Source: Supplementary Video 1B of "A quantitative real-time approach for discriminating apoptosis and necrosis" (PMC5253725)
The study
The authors build a human cancer cell line (U251) carrying a genetically encoded fluorescent caspase sensor, expose the cells to different compounds and film single cells to find out how each one dies.

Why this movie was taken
It belongs to the first tests of the sensor line. The sensor is a soluble protein, ECFP joined to EYFP by a DEVD linker that active caspases cut; cutting stops energy transfer (FRET) and raises the ECFP/EYFP ratio. One panel, apparently the ratio image: colour gives the ratio on the printed scale, from 0 (magenta) through blue, cyan, green and yellow to 2 (red); black is little or no signal. In very dim areas the colour is mostly noise. The treatment is not printed: it is either valinomycin (5 µM) or hydrogen peroxide (2.5 mM), and the file does not settle which. The clock runs from 0:00:41 to 17:00:40 (h:min:s), with about 47 distinct images, many repeated. Scale bar 50 µm.

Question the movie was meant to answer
In each treated cell, do the sensor's ratio, brightness and distribution change, and if so when and in what way?

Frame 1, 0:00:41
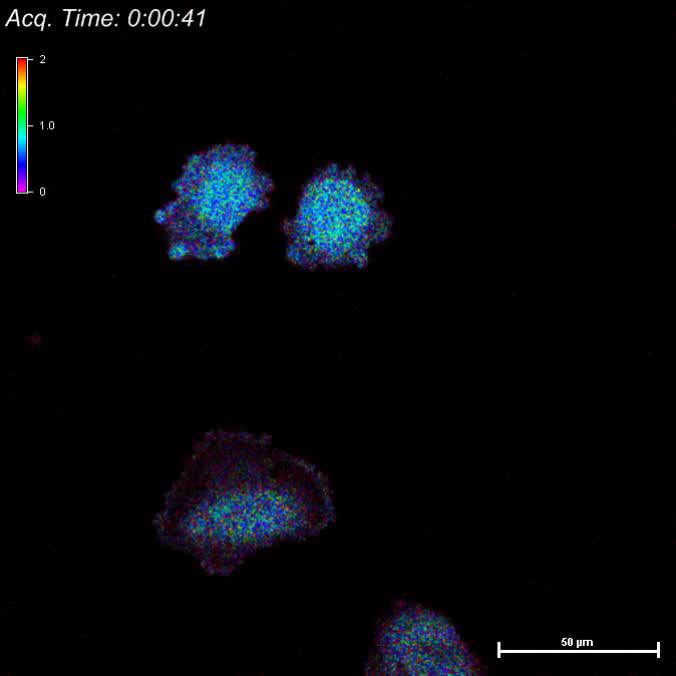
These U251 glioma-derived cells report how they die through one soluble protein, ECFP linked to EYFP by DEVD. While the linker is intact, ECFP passes energy to EYFP and the ratio stays low. Executioner caspases, chiefly caspase-3 and -7, cut DEVD, so apoptosis should raise the ratio while the membrane still holds the fragments. A cell whose membrane ruptures without caspase activity should instead lose the protein with no preceding rise. The experiment sets these outcomes against each other under either valinomycin, a potassium ionophore that depolarises mitochondria, or a high dose of peroxide, which damages lipids, proteins and DNA.

At 41 seconds the cells appear to hold mostly uncut sensor: three whole cells and one cut off by the field edge share a ratio mostly below 1, with no cell standing apart. All four retain the protein, so their membranes are probably intact. The two neighbours are compact, about 35 µm across, with strong signal and lobed margins; these could be ruffles or small blebs, and one frame cannot separate them. The third is spread wider, with signal concentrated in its body and a faint thin periphery, probably reflecting cell thickness and lower expression. The noisy ratio in that dim rim says little about caspases.

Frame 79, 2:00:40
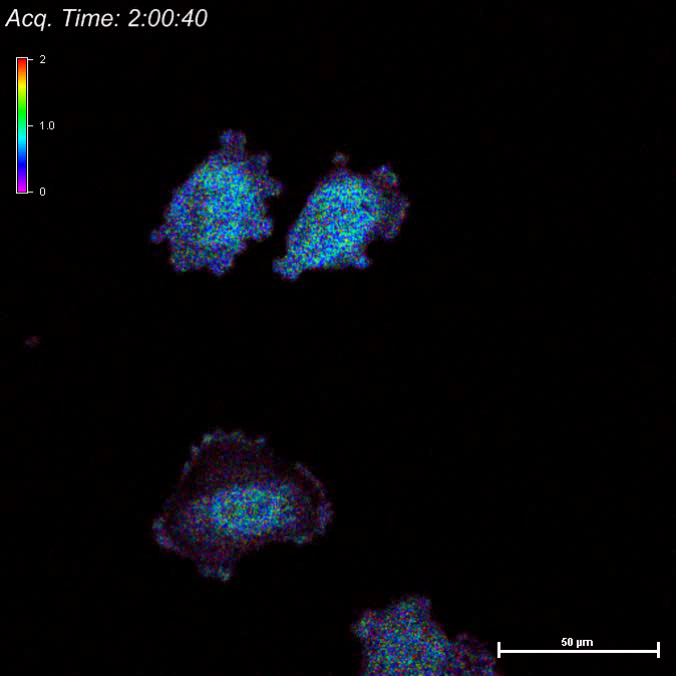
Two hours in, the cells still show no sign of executioner caspase activity or membrane rupture. All four keep their sensor, and the ratio stays mostly below 1 with no sustained rise in any cell. Whichever compound was used, its early damage has not reached either endpoint that this sensor reports.

The cortex, meanwhile, keeps remodelling. The two neighbours carry lobes that differ in size and position from one half-hour image to the next, and the right-hand cell gradually draws out from a rounded form into a tapered one. Reshaping like this probably needs working actomyosin and some ATP. In apoptosis, caspase-3 can drive blebbing by cleaving ROCK1, but the low ratio makes that unlikely here; ordinary ruffling or caspase-independent blebbing fits better, and images half an hour apart cannot separate them. The spread cell holds its outline, while signal in its body gathers into a more compact oval, perhaps as the thick region around the nucleus shifts or rounds up.

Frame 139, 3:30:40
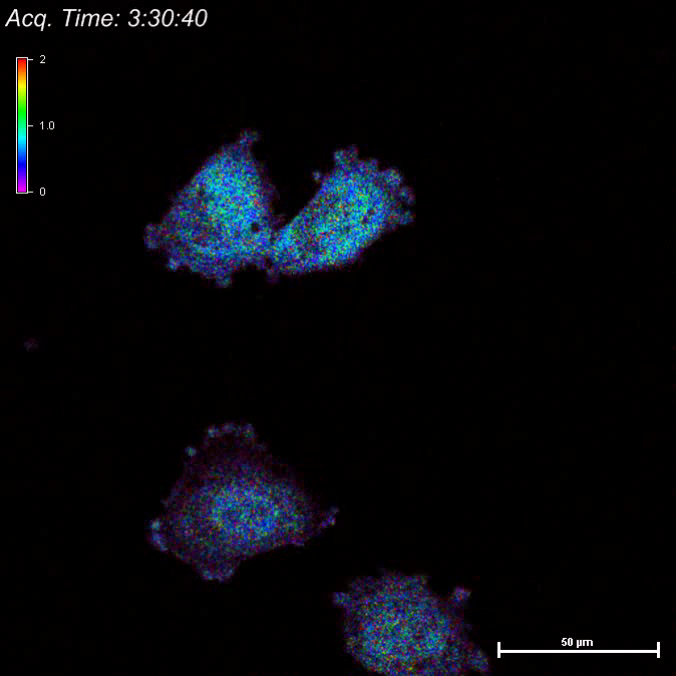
The cells remain alive by both of the sensor's criteria at three and a half hours, and they are still moving. The ratio stays mostly below 1 in all four and none has lost its protein, so DEVD is largely uncut and membranes still hold. The left neighbour broadens into a triangle while the right one extends its tapered end, and between 3:00 and 3:30 their margins meet; at this resolution, touching cannot be told from overlap or a junction. The cell at the field edge advances by several micrometres while the others hold their places, so it is probably crawling.

Spreading and advance favour the earlier reading of the lobes as protrusive or caspase-independent, since apoptotic blebbing usually accompanies retraction. Such movement needs ATP, so whichever compound is present has probably not exhausted it; glycolysis could be compensating for damaged mitochondria. Small, round sensor-free spots, one near the left cell's contact side and others that come and go in the right cell, where one was already present by 1:00, may be vacuoles, too little to call injury.

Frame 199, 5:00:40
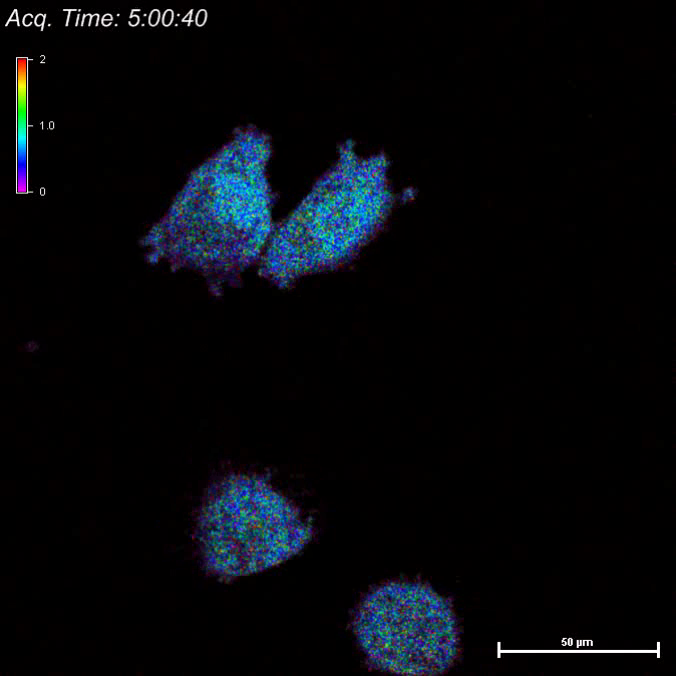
Two of the four cells have now given up their spread shape, while the sensor stays largely uncut in all of them. The field-edge cell loses its lobes and rounds into a disc about 33 µm across by 4:00. The spread cell pulls in more slowly, from nearly 60 to about 37 µm by 5:00, leaving a faint fringe that may be retraction fibres still attached to the substrate. Its protein now looks more even and stronger, as expected if the cytoplasm thickens rather than leaks. The edge cell's earlier advance did not continue.

Weakening adhesions, actomyosin contraction or both could drive this retraction. With the ratio still mostly below 1, it probably precedes, or does not need, executioner caspases. Mitotic rounding remains possible, though two cells rounding close together in time favours a shared stress.

The upper neighbours stay spread, and a thin gap along part of their border argues against extensive overlap. The left cell's sensor-free spot has gone, consistent with a transient vacuole.

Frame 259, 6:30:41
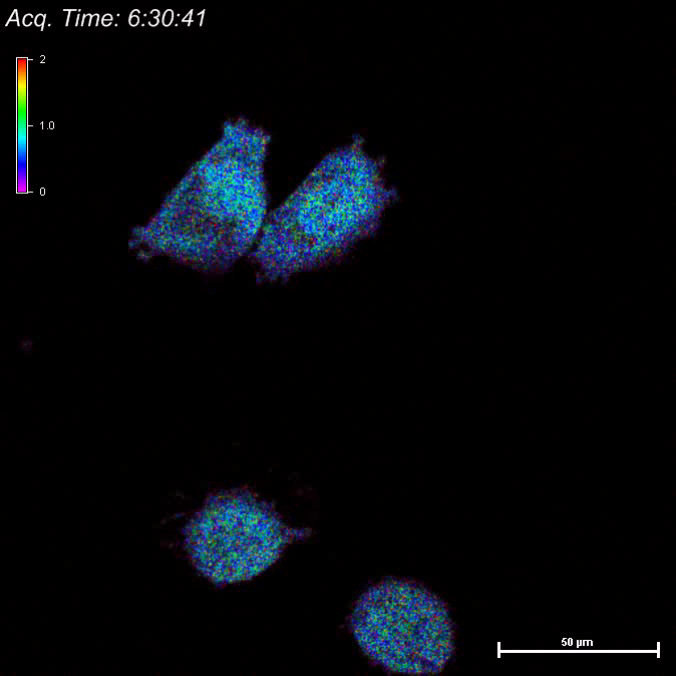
The treated cells keep retracting at different rates, still without a sustained ratio rise or loss of sensor. The formerly spread cell has contracted from about 37 to 31 µm. A short tether and faint threads remain where its periphery used to lie, supporting the retraction-fibre reading: most adhesions have let go while a few still hold. Shrinkage with the protein retained suggests contraction or water loss behind an intact membrane; a single optical view cannot give volume.

The edge cell has stayed rounded for about two and a half hours without visible cleavage, so ordinary mitosis is now less likely, though mitotic arrest is not excluded.

The upper neighbours remain elongated and attached, but the left cell withdraws its lower protrusion between 6:00 and 6:30. Both concentrate sensor in an oval region, probably the nucleus or the thick cytoplasm around it; weaker signal elsewhere may reflect thinner cytoplasm or organelles excluding the protein. With no ratio rise there, this is not evidence of local caspase activity.

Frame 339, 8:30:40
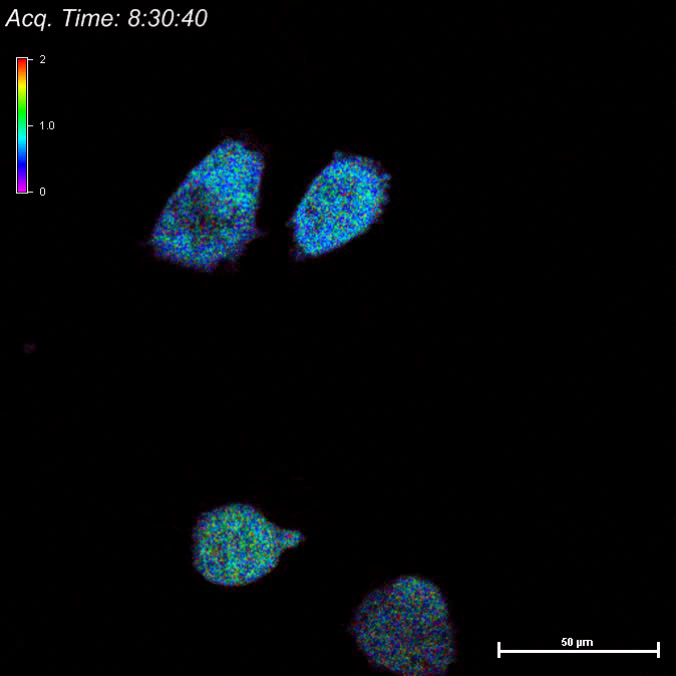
Retraction has now reached the upper pair, so all four cells are giving up their spread shape, still without a large ratio rise. Their protrusions withdraw gradually, although the left cell shows small lower spikes again at 7:00 before it draws in. The right neighbour shortens from about 56 to 41 µm and, between 8:00 and 8:30, pulls away from the left one, opening a gap of about 7 µm. Its sensor becomes more even as the thin cytoplasm gathers around the former oval, again favouring contraction over leakage. The left cell shortens less and keeps a sensor-poor zone beside its oval, perhaps crowded organelles or vacuoles.

The formerly spread cell shrinks to about 27 µm, and its tether becomes a short cone. Its ratio drifts from about 0.6 to nearly 0.8 while the upper pair stays near 0.65, so the drift is probably its own, but it is too slight to call DEVD cleavage.

The edge cell differs: it bulges at its upper margin and starts to dim by 8:00, and by 8:30 it has lost about a quarter of its signal. ECFP and EYFP fade together in the two-channel movie of this field, with no clear preceding ratio rise, so slow leakage through a failing membrane would explain this better than cleavage; flattening or a focus shift could also dim it. It is the first cell to watch for a necrosis-like loss.

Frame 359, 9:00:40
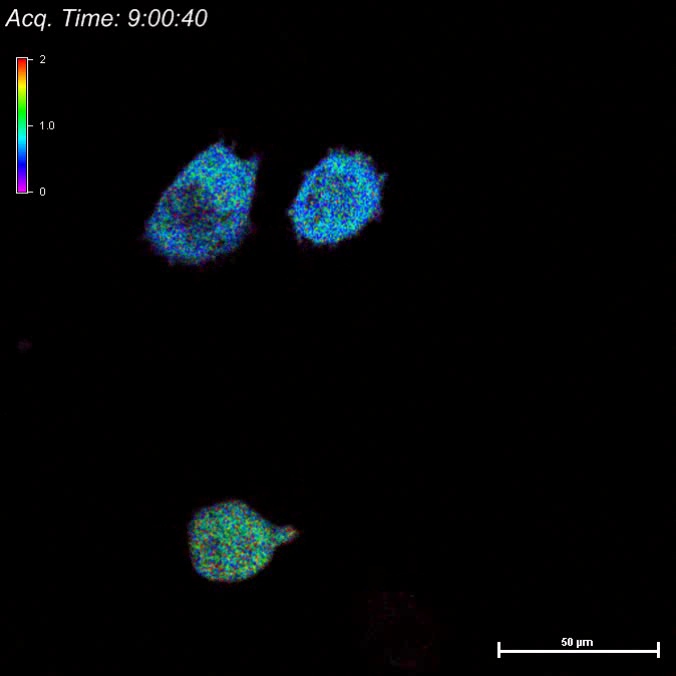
The edge cell has lost nearly all its soluble sensor within half an hour, the first necrosis-like outcome here. Its membrane has probably ruptured: over nine-tenths of the signal is gone, and a faint remnant marks where it sat. The transmitted light in the companion movie of this field shows a granular corpse still in place, which rules out simple detachment and argues against a focus shift. The dimming from 8:00 was therefore probably early leakage. No clear ratio rise came first, although a very brief one between images could be missed.

The formerly spread cell takes a different course. Its ratio climbs from nearly 0.8 to about 0.9, throughout its body, while it keeps its size, its short tether and most of its protein. In the companion movie its ECFP brightens while EYFP dims slightly, so energy transfer is falling rather than both proteins leaking. This strengthens the earlier hint of a rise and fits the start of DEVD cleavage behind an intact membrane. EYFP is also sensitive to acid and chloride, however, so ionic stress could lower its emission without caspases.

The upper pair stays near 0.65. The right cell rounds further, its spiky margin probably retraction fibres, while the left cell's sensor-poor zone persists.

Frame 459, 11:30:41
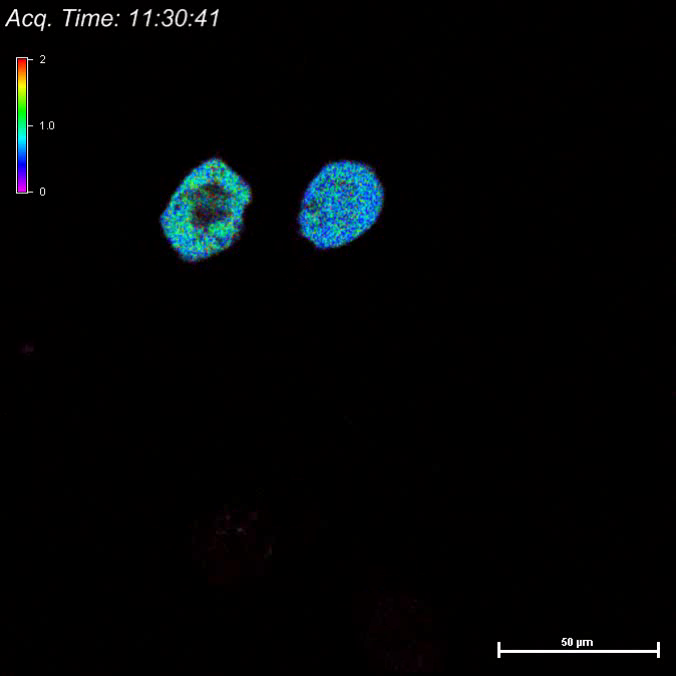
The formerly spread cell has probably completed an apoptosis-like sequence: caspases cut its sensor, then its membrane failed. Its ratio climbs throughout the body from about 0.9 at 9:00 to 1.4 at 9:30 and 1.7 at 10:00, then nearly levels off, reaching 1.9 by 11:00, while the upper right cell stays near 0.67. In the companion movie ECFP brightens until 10:00 as EYFP falls, the exchange expected when FRET is lost. Acid alone fits less well, since it dims ECFP as well as EYFP (PMC2672938). Total signal then slips by about a quarter by 11:00, perhaps early leakage, and by 11:30 only a faint remnant is left, as expected of secondary necrosis.

The nearly threefold overall rise matches that of blebbing cells in another film from this study, but most of those switch within one half-hour step. This cell takes about an hour and a half and shows no blebbing or fragmentation, so its caspase activity may be weak, and EYFP damage is not excluded.

Both upper cells lose their marginal spikes by 10:00, probably as retraction fibres detach or withdraw. The left one contracts, its ratio steps from about 0.67 to 0.8 between 9:30 and 10:30 and then holds, and its sensor-poor zone becomes a sharper central region about 10 µm across, perhaps clustered organelles or vacuoles. The step is probably real, since the right cell stays flat, but it is only about a tenth of the spread cell's rise and does not alone establish caspase activity.

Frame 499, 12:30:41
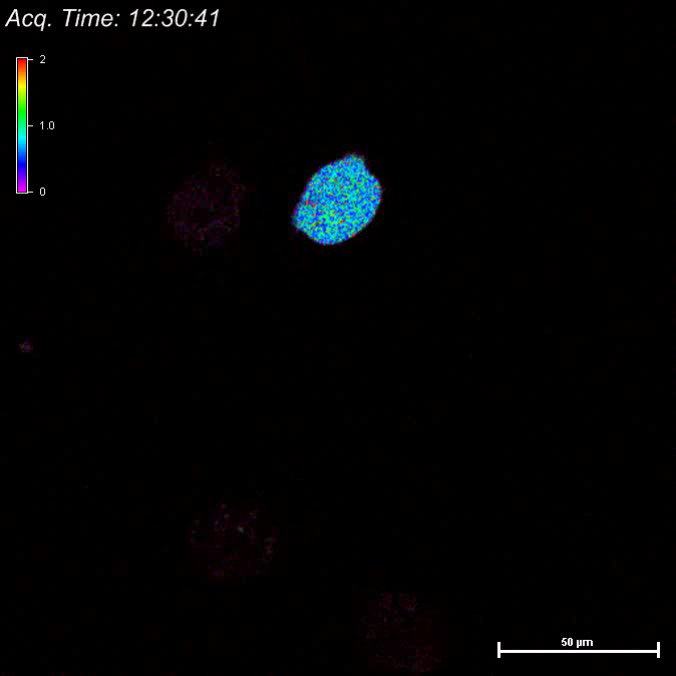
The left upper cell has lost its membrane barrier, the second necrosis-like outcome. By 12:00 it has lost over half its signal and pushes out a bulge about 12 µm wide from its upper margin; by 12:30 only a faint remnant remains. ECFP and EYFP fall almost equally in the companion movie, as expected if whole sensor leaks out while cytoplasm probably swells through a weakened cortex. The edge cell also bulged, dimmed and then emptied, which strengthens the reading of its dimming as early leakage.

The ratio held at about 0.8 before this loss, unlike the strong rise in the formerly spread cell. Extensive DEVD cleavage is therefore unlikely, though partial cleavage or a brief late rise is not excluded. The sensor-poor centre largely fills in at 12:00, perhaps because an organelle cluster dispersed or vacuoles collapsed.

The right cell keeps its protein. Its ratio edges from about 0.67 to 0.73, and a small protrusion forms at its upper margin by 12:30. The companion movie shows almost no change in its ECFP/EYFP balance, so this slight rise is weak evidence for cleavage or for ionic stress on EYFP.

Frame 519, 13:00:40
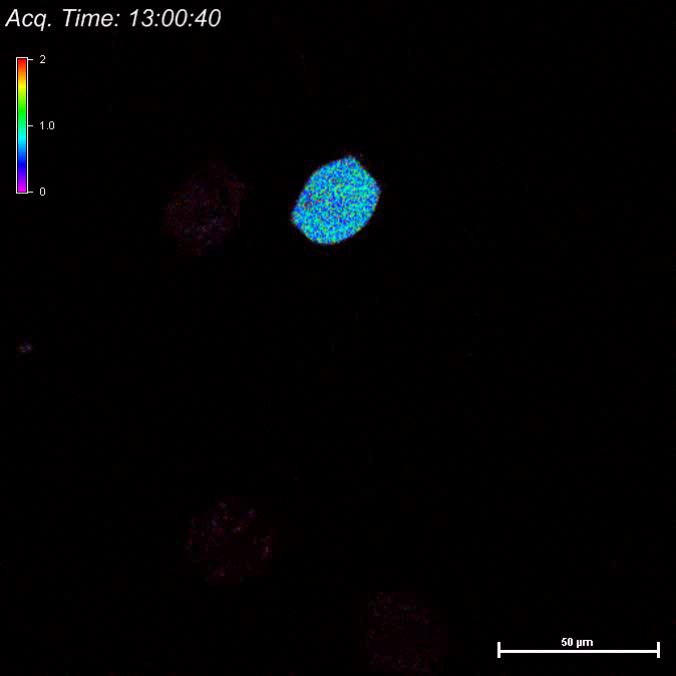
The last sensor-retaining cell still holds its membrane barrier half an hour after its left neighbour emptied. Its protein stays evenly spread with no obvious dimming, and its ratio remains mostly below 1, with no clear step beyond the slight earlier rise. Executioner caspases have therefore not cut much of the sensor, although low-level cleavage remains possible.

The small protrusion at its upper margin does not grow into the kind of bulge that came with dimming in the edge and left cells. Its flank straightens instead, leaving a blunt corner on a body still about 28 µm across. Local cortical tension or a remaining adhesion could hold that shape, so the protrusion alone is not yet a sign of impending rupture.

The three emptied cells stay as faint remnants, consistent with lasting loss of soluble protein. Under the same treatment, this cell is outlasting its neighbours, perhaps through differences in energy reserve or damage repair.

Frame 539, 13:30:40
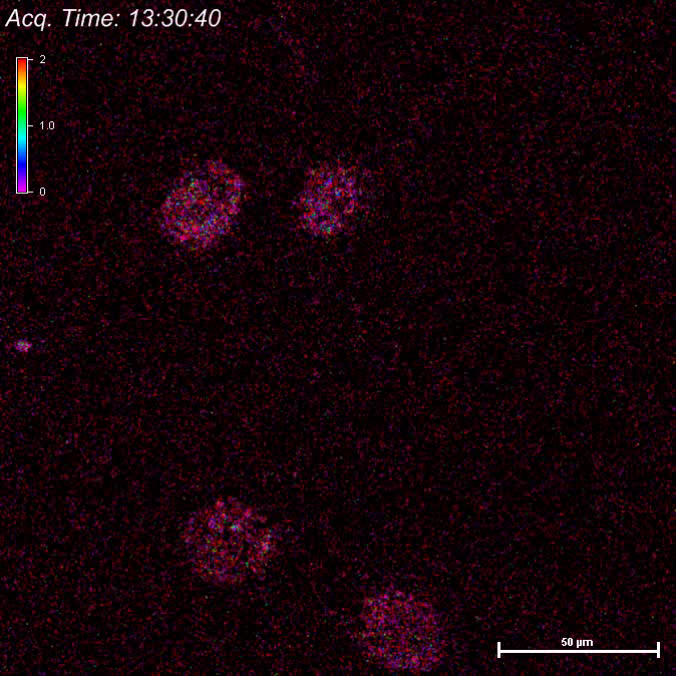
The last cell has now lost its membrane barrier, the third necrosis-like outcome. At 13:00 it held evenly spread sensor at a ratio mostly below 1; by 13:30 only a faint, mottled remnant about 22 µm across is left of a body that was about 28 µm wide. A soluble protein can escape that fast through a ruptured membrane. No dimming or large bulge preceded the loss in the images, so failure was either more abrupt than in the edge and left cells or its early phase fell between images. The small protrusion may have marked a weakening cortex after all, though the link is unproven.

Extensive DEVD cleavage probably did not come first, but a brief late rise could be missed. The mixed ratio in the remnants is noise, not caspase activity, and the older remnants have not regained sensor: they and the background brighten together, as expected if the display rescaled. What persists may be trapped protein or autofluorescence.

All four cells have now emptied, only one after a strong ratio rise.

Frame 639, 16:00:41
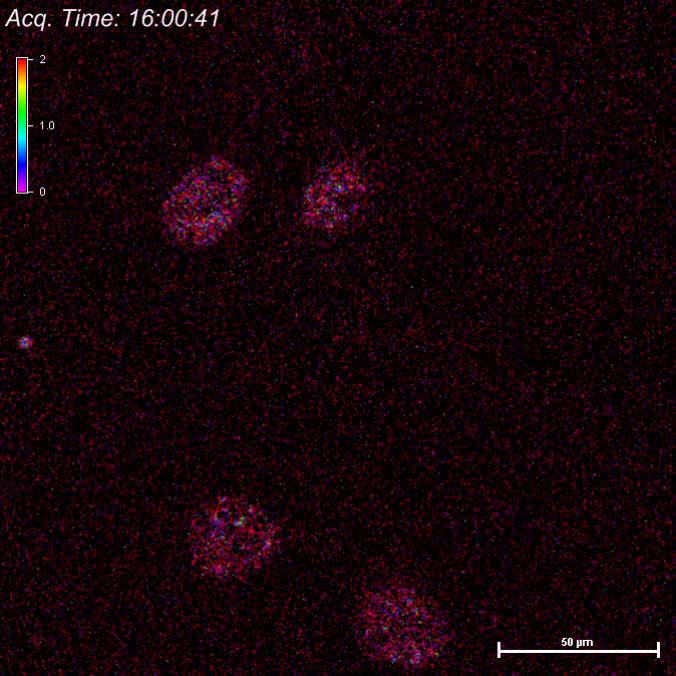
The four cells show no further biological change over these two and a half hours: all remain emptied corpses. Each remnant keeps its place and approximate size, about 24 by 16 µm for the last cell to fail and roughly 25 to 29 µm at the longest for the others, and none regains sensor. The last cell's drop between 13:00 and 13:30 was therefore a lasting loss of its membrane barrier, as in its neighbours, rather than a passing focus shift.

The weak signal that persists no longer drains away noticeably. Freely soluble protein should have escaped by now, so what is left is probably sensor trapped in or bound to the collapsed cytoskeleton and nucleus, or autofluorescence. The corpses also stay whole, including the one that showed the strong ratio rise, so it does not visibly break into apoptotic bodies even after its likely DEVD cleavage.

The speckled ratio in these remnants is too noisy to report caspase activity.

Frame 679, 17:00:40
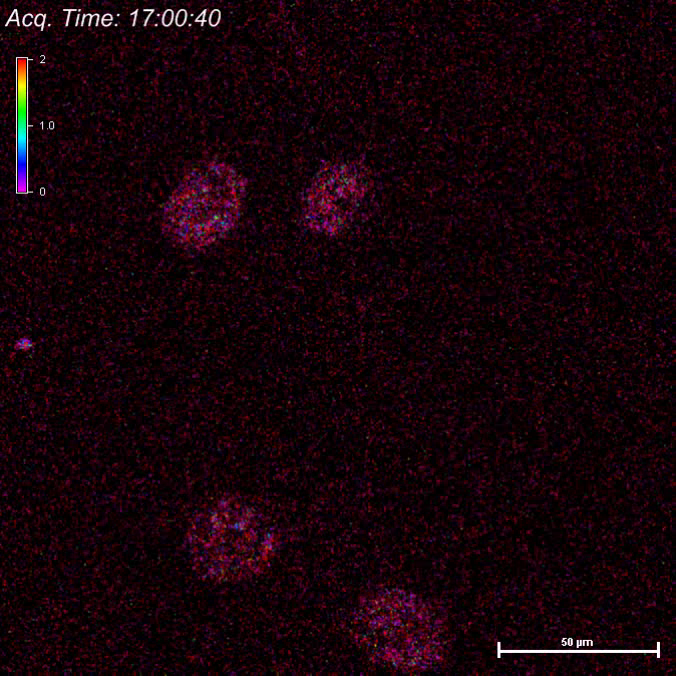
The four corpses do not visibly change in this last hour. Each keeps its place and outline and none regains sensor, so the membrane failures are lasting and what remains is probably trapped protein or autofluorescence.

Over 17 hours, all four cells first retract and later lose their soluble sensor, but by two routes. The edge cell (by 9:00), left cell (by 12:30) and right cell (by 13:30) empty with no strong ratio rise first, as in primary necrosis, though a rise shorter than the half-hour sampling could be missed and the left cell's small step to about 0.8 could mean slight cleavage. Only the formerly spread cell raises its ratio strongly, mostly between 8:30 and 10:00 and to about 1.9 by 11:00, before emptying by 11:30, which fits DEVD cleavage followed by secondary necrosis. The mostly necrosis-like outcome would suit severe peroxide damage, but valinomycin could also cause it by depleting ATP, and four cells cannot identify the treatment.

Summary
These U251 cells carry a soluble ECFP-DEVD-EYFP sensor. Executioner caspases cut DEVD, which stops FRET and raises the ratio; membrane rupture lets the protein escape. For the first hours all four cells keep a ratio near 0.6 and reshape their margins, so damage has reached neither endpoint. They then retract: the edge cell rounds by 4:00, the spread cell contracts by 5:00, and the upper pair draws in more gradually, clearly by 8:30. The edge cell dims from 8:00 and empties between 8:30 and 9:00 without a clear prior rise. The formerly spread cell instead climbs from nearly 0.8 at 8:30 to 1.7 at 10:00 and 1.9 at 11:00, then empties by 11:30, which fits caspase cleavage followed by secondary necrosis. The left cell empties by 12:30 after a small step to about 0.8, and the right by 13:30 with almost no rise. All four remain as faint corpses to 17:00. One treatment thus apparently yields two routes to membrane failure.

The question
The movie answers this partly. Three cells lose brightness without a strong ratio rise: the edge cell (dimming from 8:00, empty by 9:00), left cell (dim at 12:00, empty by 12:30) and right cell (13:00 to 13:30). As the edge and left cells dim, ECFP and EYFP fall together in the companion two-channel movie of this field, which fits leakage. One, the formerly spread cell, raises its ratio throughout its body, mostly from 8:30 to 10:00, with ECFP rising as EYFP falls, before emptying by 11:30. Sensor distribution mostly evens out as cells round, though the left cell forms a sensor-poor centre, then drops to faint, mottled remnants. The 9:00, 10:00, 11:00, 11:30, 13:00 and 13:30 images show this best. Half-hour sampling could hide brief rises, the display rescales with the brightest cell so brightness is relative, remnant ratios are uninterpretable, and four cells cannot identify the compound or establish how common each route is.

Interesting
1. The first cell to round is the first to empty, the spread cell is second in both, and the upper pair is last. Early retraction may report accumulated damage that sets the time of rupture. Confidence is low with four cells. Tracking many cells, with an ATP or mitochondrial-potential sensor, would test the link.

2. The edge and left cells bulge and dim before emptying, which could mean cytoplasm swells through a weakened cortex. The bulges are visible, but the cause is a guess, and the right cell empties without a large one. Imaging every minute with a membrane marker and a dead-cell dye, with or without an osmotic protectant, would test it.

3. The spread cell's ratio rises nearly threefold overall, as in blebbing cells of another film from this study, but it takes about an hour and a half where most of those switch within half an hour, and it shows no blebbing or fragmentation. Caspase activity may be weak, perhaps because ATP is low, since lowering ATP beforehand inhibits caspase-3 activation (PMC7556867), or EYFP may be damaged. The rise is clear; its cause is only probably caspase. An uncleavable sensor, zVAD treatment and an ATP sensor would separate these.

